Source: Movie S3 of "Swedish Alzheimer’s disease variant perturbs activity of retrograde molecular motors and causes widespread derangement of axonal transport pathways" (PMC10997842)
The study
The authors use human neurons and other models to examine how familial Alzheimer's disease variants of the amyloid precursor protein (APP), mainly the Swedish variant, relate to transport of APP and other cargoes along axons.

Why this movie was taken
It belongs to a set of three (S1-S3) comparing GFP-tagged wild-type, Swedish and London APP. From the order in the text this one is probably London (V717I) APP-GFP, but the caption does not say so. Human neural stem cells were differentiated towards neurons for 38 days, transfected, and filmed live 2 days later in distal neuronal projections by confocal microscopy (63x oil objective). Single panel; the signal should be APP-GFP, apparently in intensity pseudo-colour (dark blue low, green to yellow high). Movies were recorded at 2 frames per second for 30 s or 4 for 60 s; about 240 distinct frames fits the latter. No clock is visible; the scale bar length is not given, nor which end faces the cell body.

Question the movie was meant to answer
How do the APP-GFP particles behave along the projection over time, and does this differ between APP variants?

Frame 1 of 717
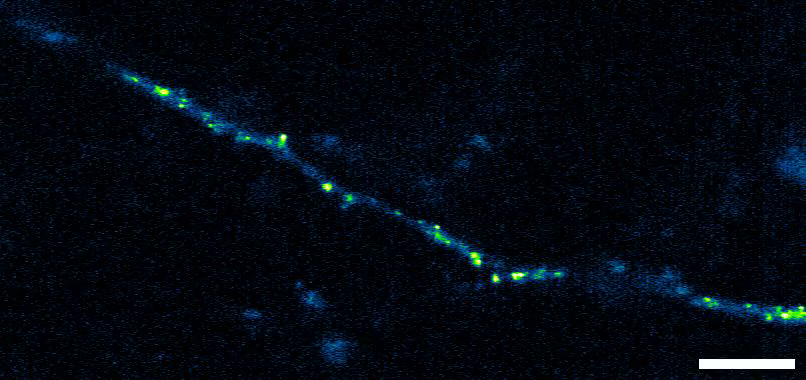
The neuron being filmed derives from human neural stem cells, and this stretch is a distal projection, probably an axon, carrying APP-GFP. APP is a single-pass membrane protein, so it must travel in membranes. Other work shows that it leaves the Golgi in vesicles that kinesin-1 drives rapidly outward along microtubules, while dynein returns APP-containing endosomes and degradative organelles toward the soma. Secretases cut APP along this route. The London substitution, if this is that variant, lies near the γ-secretase site and favours longer Aβ peptides; the movie asks whether such a variant also changes how the carriers move.

At this moment the projection holds many discrete APP-GFP particles, spaced singly or in small groups, with a crowded cluster at the end of the stretch shown in the close-up. The brightest spots could be single organelles rich in APP or several vesicles too close to resolve. Weaker APP-GFP signal between them probably comes from the plasma membrane and small, unresolved carriers. The projection blurs just before that cluster, probably because it leaves the focal plane, so particles there may be missed. One frame cannot separate moving from stationary cargo, and transport direction remains unassigned because the soma's side is unknown.

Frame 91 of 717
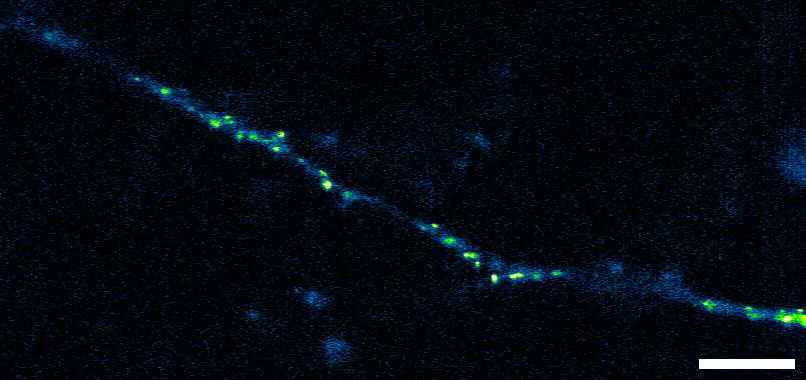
The neuron is carrying part of its APP-GFP cargo while much of the rest stays parked, over about 7.5 s if the movie was taken at 4 frames per second. Most particles at the bend, the bright one midway and most of the crowded cluster barely shift, so they are probably paused carriers, perhaps tethered or held by opposing motors, or resident endosomes or lysosomes.

In the sparse stretch between the midway particle and the bend, one carrier runs away from the crowded cluster, slows, and waits about 2.5 s beside a dim site just short of the midway particle. It then runs on past the midway particle into the segment beyond, as a weaker one did shortly before. The dim site stays behind, so it is separate parked cargo. In that segment, small particles leave a bright group and move toward the midway particle, one covering about 0.7 of a scale-bar length in 3 s. The crowded cluster exchanges cargo too: a particle at its edge merges into it, and near the end a carrier leaves it toward the bend.

Such run-and-pause behaviour fits motor-driven transport better than diffusion, but kinesin and dynein cannot be assigned without the soma's side.

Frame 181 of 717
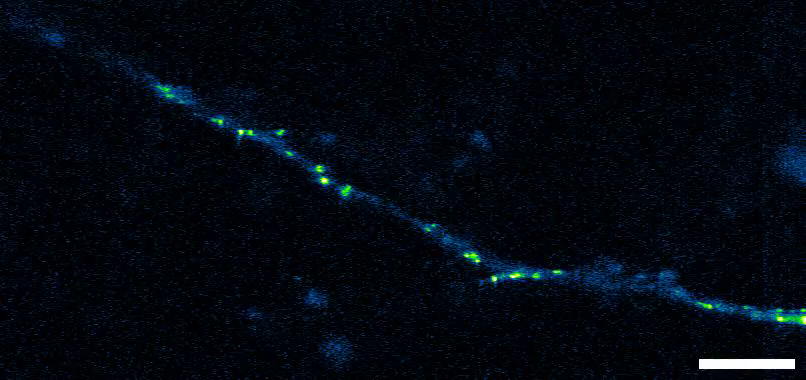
Motors are carrying APP-GFP both ways through the segment beyond the midway particle, and single runs can now be followed. The carrier that has just passed the midway particle keeps going away from the crowded cluster, covering about half a scale-bar length in 1.5 s (assuming 4 frames per second) before it is lost near the side protrusion. On the way it passes a particle coming the other way, which advances in fairly even steps toward the midway particle, about half a bar in just under 4 s, and halts beside it. A second follows and halts at the same place. A third sets off from the upstream pair and is still running as it reaches them. If the bar were 10 µm, the two directions would run at about 3.4 and 1.5 µm/s, within the range reported for APP-EGFP in rat cortical axons [PMC3889811].

Near the crowded cluster, the carrier that had just left it runs another half bar toward the bend and joins a group. The midway particle, the upstream pair and most bend particles hold position, so carriers pass parked neighbours. The halts could reflect docking, motor detachment or crowding, and at least one is brief: a small particle leaves the midway group and reaches the dim site, which brightens.

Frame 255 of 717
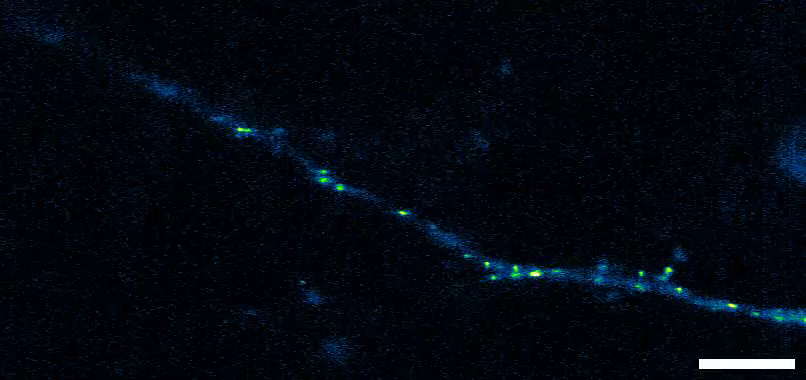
Motors carry the running APP-GFP carrier of the last interval straight past the midway particle and the dim site, then on across the sparse stretch toward the bend. It covers almost a full scale-bar length in about 6 s (assuming 4 frames per second) without a clear stop. An unbroken track from the upstream pair shows that it is a newcomer, while a previously halted carrier stays behind. Parked organelles therefore do not block the track.

Nearer the crowded cluster, a second large carrier comes the opposite way. It leaves the cluster about 2.5 s into the interval, covers roughly 0.7 of a bar toward the bend in just over 3 s, and then pauses. Near the bend, one of a close pair makes a short hop toward the crowded cluster and stops, while most neighbours remain parked. The dim-site particle begins to drift toward the midway group.

Farther back, groups fade while sharp particles appear in the previously blurred segment, and the crowded cluster dims at the same moment. This probably reflects a focus shift, so these changes do not show cargo leaving or arriving; the two bright carriers, by contrast, shift progressively between images.

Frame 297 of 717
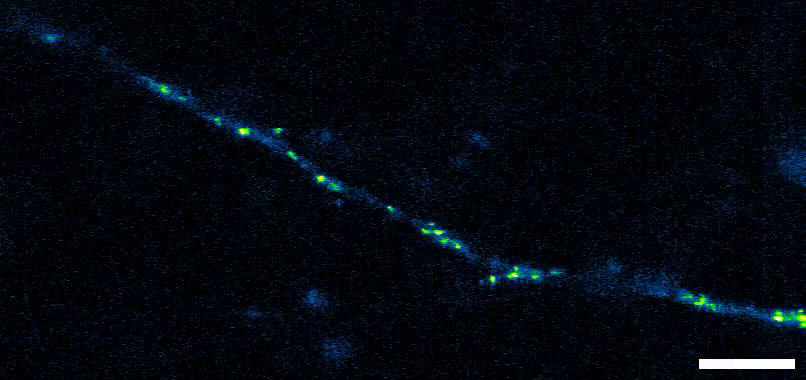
Motors are now carrying APP-GFP both ways in the sparse stretch as well. The bright carrier of the last interval finishes its crossing toward the bend, about half a scale-bar length in 2.5 s (assuming 4 frames per second), and joins a group where its identity is lost. A weaker particle follows at a somewhat lower average pace, with one pause. Behind the midway group, which stays put, another small particle starts the same way.

Two carriers go in the opposite direction. The large one from the crowded cluster resumes after a short pause, covers about 0.4 of a bar in 2 s, then stalls among other particles. Near the bend, a bright particle that had long been parked suddenly sets off toward the sparse stretch and covers about half a bar in just over 1 s, more than twice the pace of the carriers it is about to meet. This shows that parked cargo can be restarted. Opposed runs fit kinesin- and dynein-driven carriers sharing a microtubule array; the speed difference could reflect different motors or cargo, but which is which remains unknown.

Earlier-faded upstream particles return just as those near the side protrusions blur, which strengthens the focus-shift explanation and means the protrusions probably did not lose cargo.

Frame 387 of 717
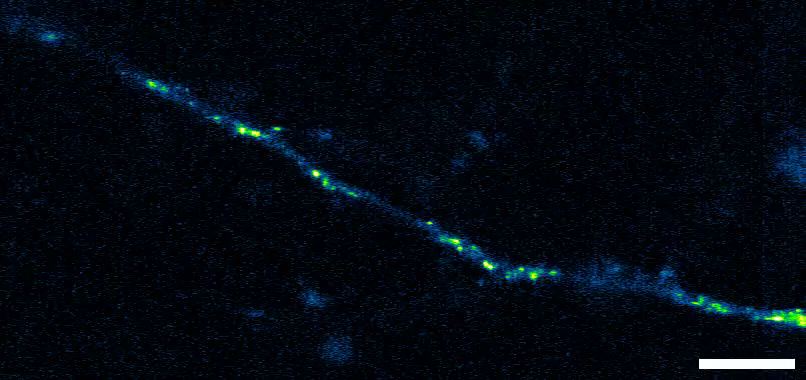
The neuron keeps its two-way APP-GFP traffic running, and two carriers cross in the sparse stretch. The fast carrier released near the bend meets the weak follower less than a second into the interval. They overlap for about one image, then each continues in its own direction, so they pass rather than reverse or collide. The follower goes on to the group ahead. The fast carrier pauses for just over a second, then reaches the midway group. About 1.5 s later a bright carrier leaves the far side of that group and runs some 0.6 of a scale-bar length upstream in 2 s (assuming 4 frames per second). It is probably the same one, pausing at the midway site rather than docking for good.

Behind the midway group, a small particle creeps toward it, then is lost. By the end, weak signal extends from the group's bend side. Nearer the crowded cluster, a weak carrier runs about half a bar to the cluster's edge.

At the bend, a long-parked bright particle shifts from the projection's edge onto its main shaft, which suggests a local release or track change. Nearly 3 s later a second particle moves along that edge and halts beside it. Most other clusters stay parked.

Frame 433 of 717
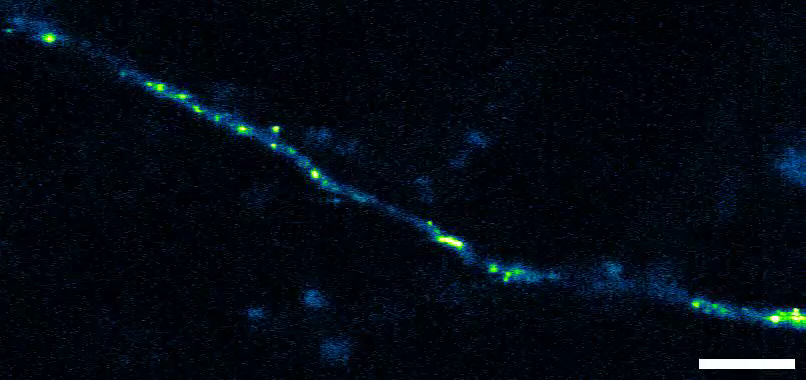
Motors separate two APP-GFP carriers at the bend that had lain side by side for only about a second (assuming 4 frames per second). One shifts slightly toward the crowded cluster and stops. The other heads toward the midway group, pauses for about a second, then merges with the group at the near end of the sparse stretch, which becomes brighter and elongated. As they part, a weak particle comes past from the near-end group in the opposite direction. Because the second carrier was seen arriving, this is more likely adjacent vesicles with separate motors than fission of one organelle.

Upstream of the midway group, the bright carrier running away from it enters the parked pair. Within about a second a bright spot emerges on the far side, pauses beside the next particle, then moves on. It is probably the same carrier, which would have travelled over 1.3 scale-bar lengths from the midway group in about 6 s. Weaker particles leave the pair in the other direction.

The weak signal leaving the midway group only creeps into the sparse stretch before fading, so no sustained run is confirmed. Bend particles nearest the blurred segment fade while the far upstream end sharpens, probably another focus shift.

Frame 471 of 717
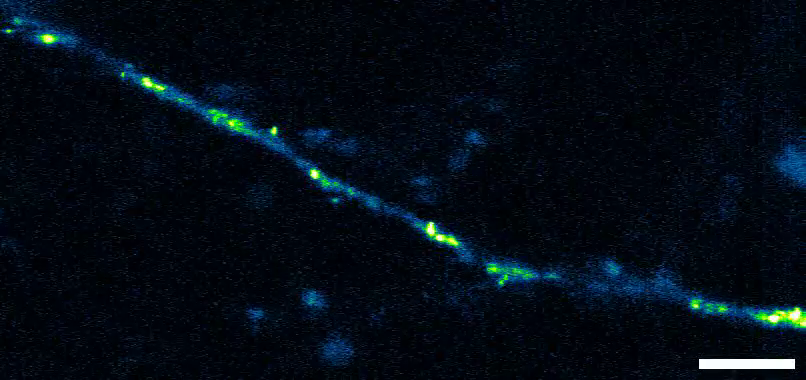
Slow, short APP-GFP movements now predominate, and no bright carrier crosses the sparse stretch in about 3 s (assuming 4 frames per second). In the far upstream segment, an elongated signal, probably two or more carriers, moves away from the midway particle in uneven steps and ends beside a bright particle that itself barely creeps the same way. It covers about a quarter of a scale-bar length, well below the pace of earlier runs. A weaker particle behind it goes the opposite way into a group, so upstream cargo gathers into two clusters. Motors probably engage only briefly here, or opposing motors or crowding hold carriers back.

There is one fast exception. The small shaft particle beside the side protrusion, parked for about 2 s, suddenly runs away from the midway particle, about a third of a bar in under a second, and joins the upstream group. A weak carrier also moves about a quarter of a bar into the crowded cluster.

At the near end of the sparse stretch, the merged bright signal compacts, then in the last second extends away from the crowded cluster into two spots. That fits neighbouring carriers overlapping rather than fusing, though fission remains possible. The midway particle and bend particles stay parked.

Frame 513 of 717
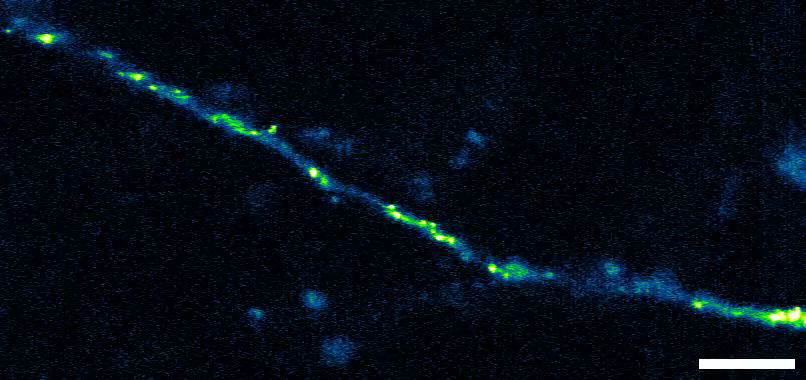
Motors bring APP-GFP carriers from opposite directions to one site in the sparse stretch, over about 3.5 s (assuming 4 frames per second). Two weak particles on the midway side move toward the bend. The trailing one advances in even steps for nearly half a scale-bar length in just over 2 s. Meanwhile, part of the bright group near the bend moves away toward the midway particle and stalls about a third of a bar out as the incoming pair arrives. The site now holds a nearly continuous chain of particles. The leading incoming carrier may have passed through, but identities are lost. Crowding or a local microtubule discontinuity could explain the shared halt, although one meeting may be coincidence.

Upstream, the two gathered clusters exchange and release cargo, so the clustering was temporary. Two small particles leave the cluster nearer the midway particle and run toward the farther one, another leaves the farther one in the same direction, and one sets off toward the midway particle.

The crowded cluster also releases a carrier, which runs about a third of a bar toward the bend in roughly a second and stops beside a waiting particle. The midway particle remains parked.

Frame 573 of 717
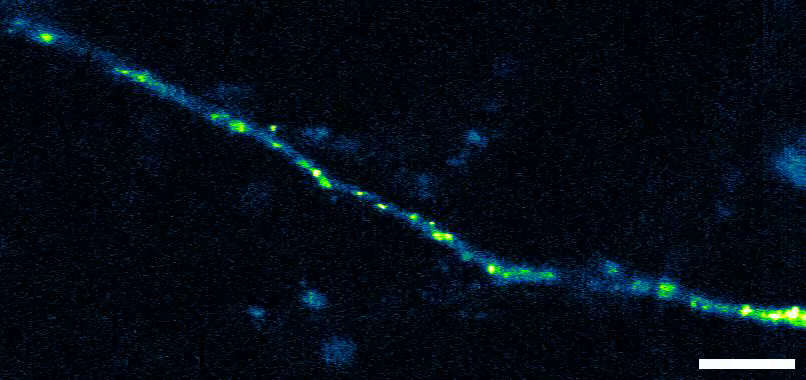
Motors break up the APP-GFP pile-up in the sparse stretch over about 5 s (assuming 4 frames per second). The leading carrier runs toward the midway particle, covering about half a scale-bar length in under 2 s, then halts and edges slightly back. A second carrier follows only a short way and stops, and a third separates slightly from the bright group. While these three wait, a weak carrier emerges from the second, runs past the leader and reaches the midway group, more than half a bar in about 1.3 s. The stretch therefore stays passable beside the halted carriers. With different halting sites as well, a single fixed obstacle is less convincing; intermittent motor engagement or opposing motors fit better.

Upstream, a weak particle leaves the group beside the side protrusion and creeps toward the midway particle, which remains parked. At the end, a bright spot separates from the crowded cluster toward the bend, probably a departing carrier. Between them, particles sharpen in the blurred segment and brightness shifts toward the cluster; a focus change could explain this as well as transport.

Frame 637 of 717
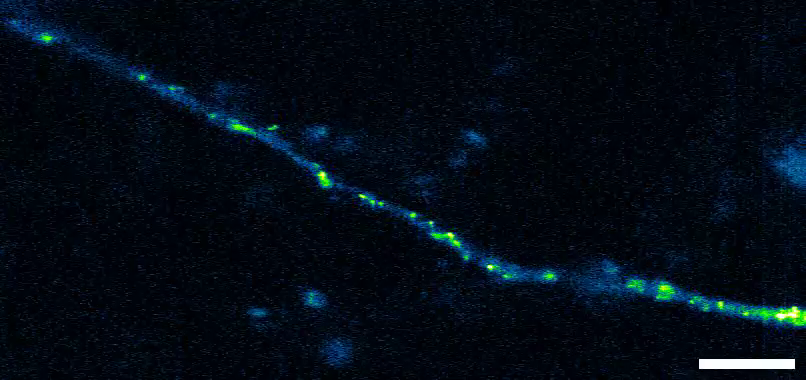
Motors bring APP-GFP together at several sites and also run carriers past each other over about 5 s (assuming 4 frames per second). In the sparse stretch, the stalled leader edges back while the second carrier moves up to it; they overlap briefly, then separate slightly. A weak carrier runs in from the near-bend group and stops behind them. This looks like queuing rather than fusion. On the upstream side, a weak particle from the side-protrusion group meets a carrier that had left the midway group. One particle goes on to join that group, while another runs about half a scale-bar length away from it. The long-parked midway particle itself edges slightly under a tenth of a bar toward the sparse stretch, so it is not rigidly anchored.

The spot beside the crowded cluster hesitates, then runs about 0.4 of a bar toward the bend in a second, which supports its being a departing carrier. A carrier from the blurred segment then runs the other way, about 0.4 of a bar toward the cluster. Later, a carrier leaves the bend group for the near edge of the bright pair, covering about 0.6 of a bar in 2 s. Particles just beyond the bend thin out, by departure or defocus.

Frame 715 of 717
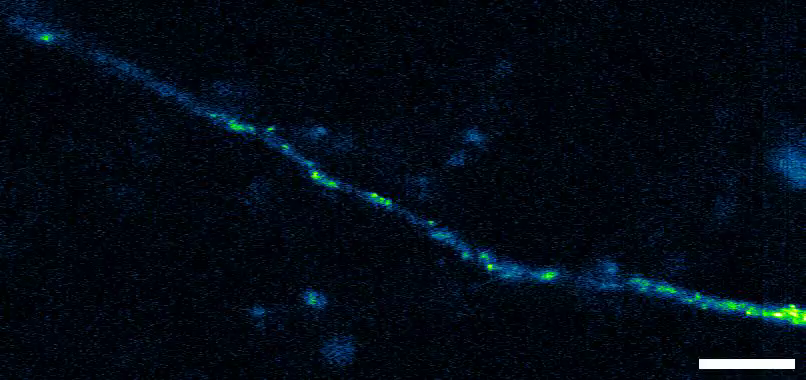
Motors end the movie by moving APP-GFP in opposite directions, away from the bend region and into the crowded cluster, over about 6.5 s (assuming 4 frames per second). The carrier coming from the blurred segment runs another half of a scale-bar length in about 4 s, slows at the cluster's edge, and merges into it. An elongated signal, probably several carriers, follows while the parked groups behind it dim. Together with the earlier outgoing runs, this shows that the cluster both receives and releases cargo.

In the sparse stretch, carriers advance from the bright pair near the bend, which fades markedly. Some converge briefly into one bright spot, separate within about a second or two, then stall close together, again favouring queuing over fusion. The leading carrier creeps and then runs into the midway group, which spreads into two spots, so this parked site holds several carriers. Weak particles also approach it from the side protrusions, while one leaves it upstream. Farther upstream, one parked particle creeps away from the midway group as it fades; others vanish by departure or defocus.

This neuron shows mixed bidirectional, run-and-pause transport; any variant effect requires the wild-type comparison.

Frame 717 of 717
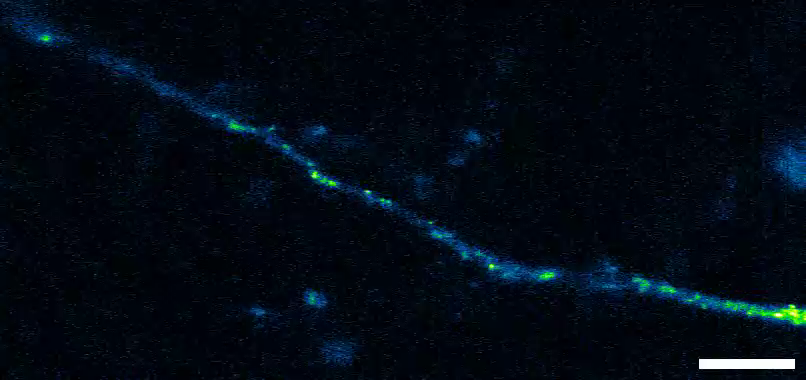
Motors probably restart one stalled APP-GFP carrier in the sparse stretch as the movie ends. Only about one recorded image separates these frames, roughly a quarter of a second (assuming 4 frames per second). In that time the leading member of the stalled trio moves slightly under a tenth of a scale-bar length toward the midway group, while the two behind it hold position. Its neighbours' stillness argues against drift of the whole projection and supports separate carriers queuing rather than one fused organelle. A single displacement cannot show whether this is a sustained run or a brief hop, or give a reliable speed.

One weaker particle at the bend dims and spreads, which may be only defocus or noise. The midway group, the brightest bend particles and the crowded cluster stay in place, so most visible cargo remains parked at the end while a few carriers restart independently.

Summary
The neuron moves APP-GFP in membrane carriers along a distal projection, probably on microtubules, in directed runs between pauses. Times assume 4 frames per second for 60 s. Traffic is two-way from the start: in the first 9 s carriers run from the bend past the midway particle while others come the other way. One carrier runs from the upstream segment past the midway particle to the bend group between about 12 and 24 s without a clear stop. A large one leaves the crowded cluster at about 18 s. Near 24 s a parked carrier by the bend restarts, crosses an oncoming one, and probably passes the midway group at about 30 s, reaching the far upstream segment by 36 s. By about 43 s carriers from both directions crowd one site; they spread out by 48 s, then stall and queue while weaker ones pass. The crowded cluster releases carriers at about 7, 18, 41 and 49 s and receives others, the last near 57 s. Kinesin and dynein probably drive this traffic, but neither was imaged, and the soma's side is unknown.

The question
The movie partly answers the question. APP-GFP particles move in both directions, running, pausing and restarting independently, while many remain parked. Frames 91–181 and 297–387 show carriers passing one another; 181–297 shows the longest run toward the bend. Frames 433–573 show crowding and dispersal, and 573–717 show queuing. Runs away from the crowded cluster are mostly faster (about 0.34 scale-bar lengths per second in a dozen runs) than runs toward it (about 0.17 in eight). Focus shifts (near 255 and 433), a general brightening from about 32 to 44 s and crowding limit tracking, so pause fractions remain uncertain. This movie alone cannot show whether variants differ. Of its companions, S1 (probably wild-type) also shows runs both ways, whereas S2 (probably Swedish) shows no sustained runs. With one projection each, this is only a hint.

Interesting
The direction-dependent speed could mean different motors, cargo or tracks. In rat cortical axons APP-EGFP reaches higher speeds outward than inward [PMC3889811], which would put the soma beyond the crowded cluster, but in other neurons the ranges largely overlap [PMC5406469]. I am fairly confident of the asymmetry, not of its polarity. EB3 comets would give microtubule polarity, and labelled motors would test the cause.

Carriers meet, queue and separate in the sparse stretch (frames 513–717), while others pass the same places. A complete block is therefore unlikely; opposing motors or intermittent engagement fit better. The midway group and crowded cluster retain signal while exchanging carriers, so they could be endolysosomal stations, varicosities or presynaptic sites. Photobleaching each site and co-imaging LAMP1, Rab5 and synaptophysin would test turnover and identity.

APP-GFP spots lie just off the shaft, beside the upstream segment (frames 1, 433 and 573) and near the blurred segment (255), and one at the bend's edge moves onto the shaft around frame 350. Cargo may enter filopodia or nascent branches, or a crossing neurite may carry it. Confidence is low. Volumetric imaging with a membrane marker and labelled actin and microtubules would decide.

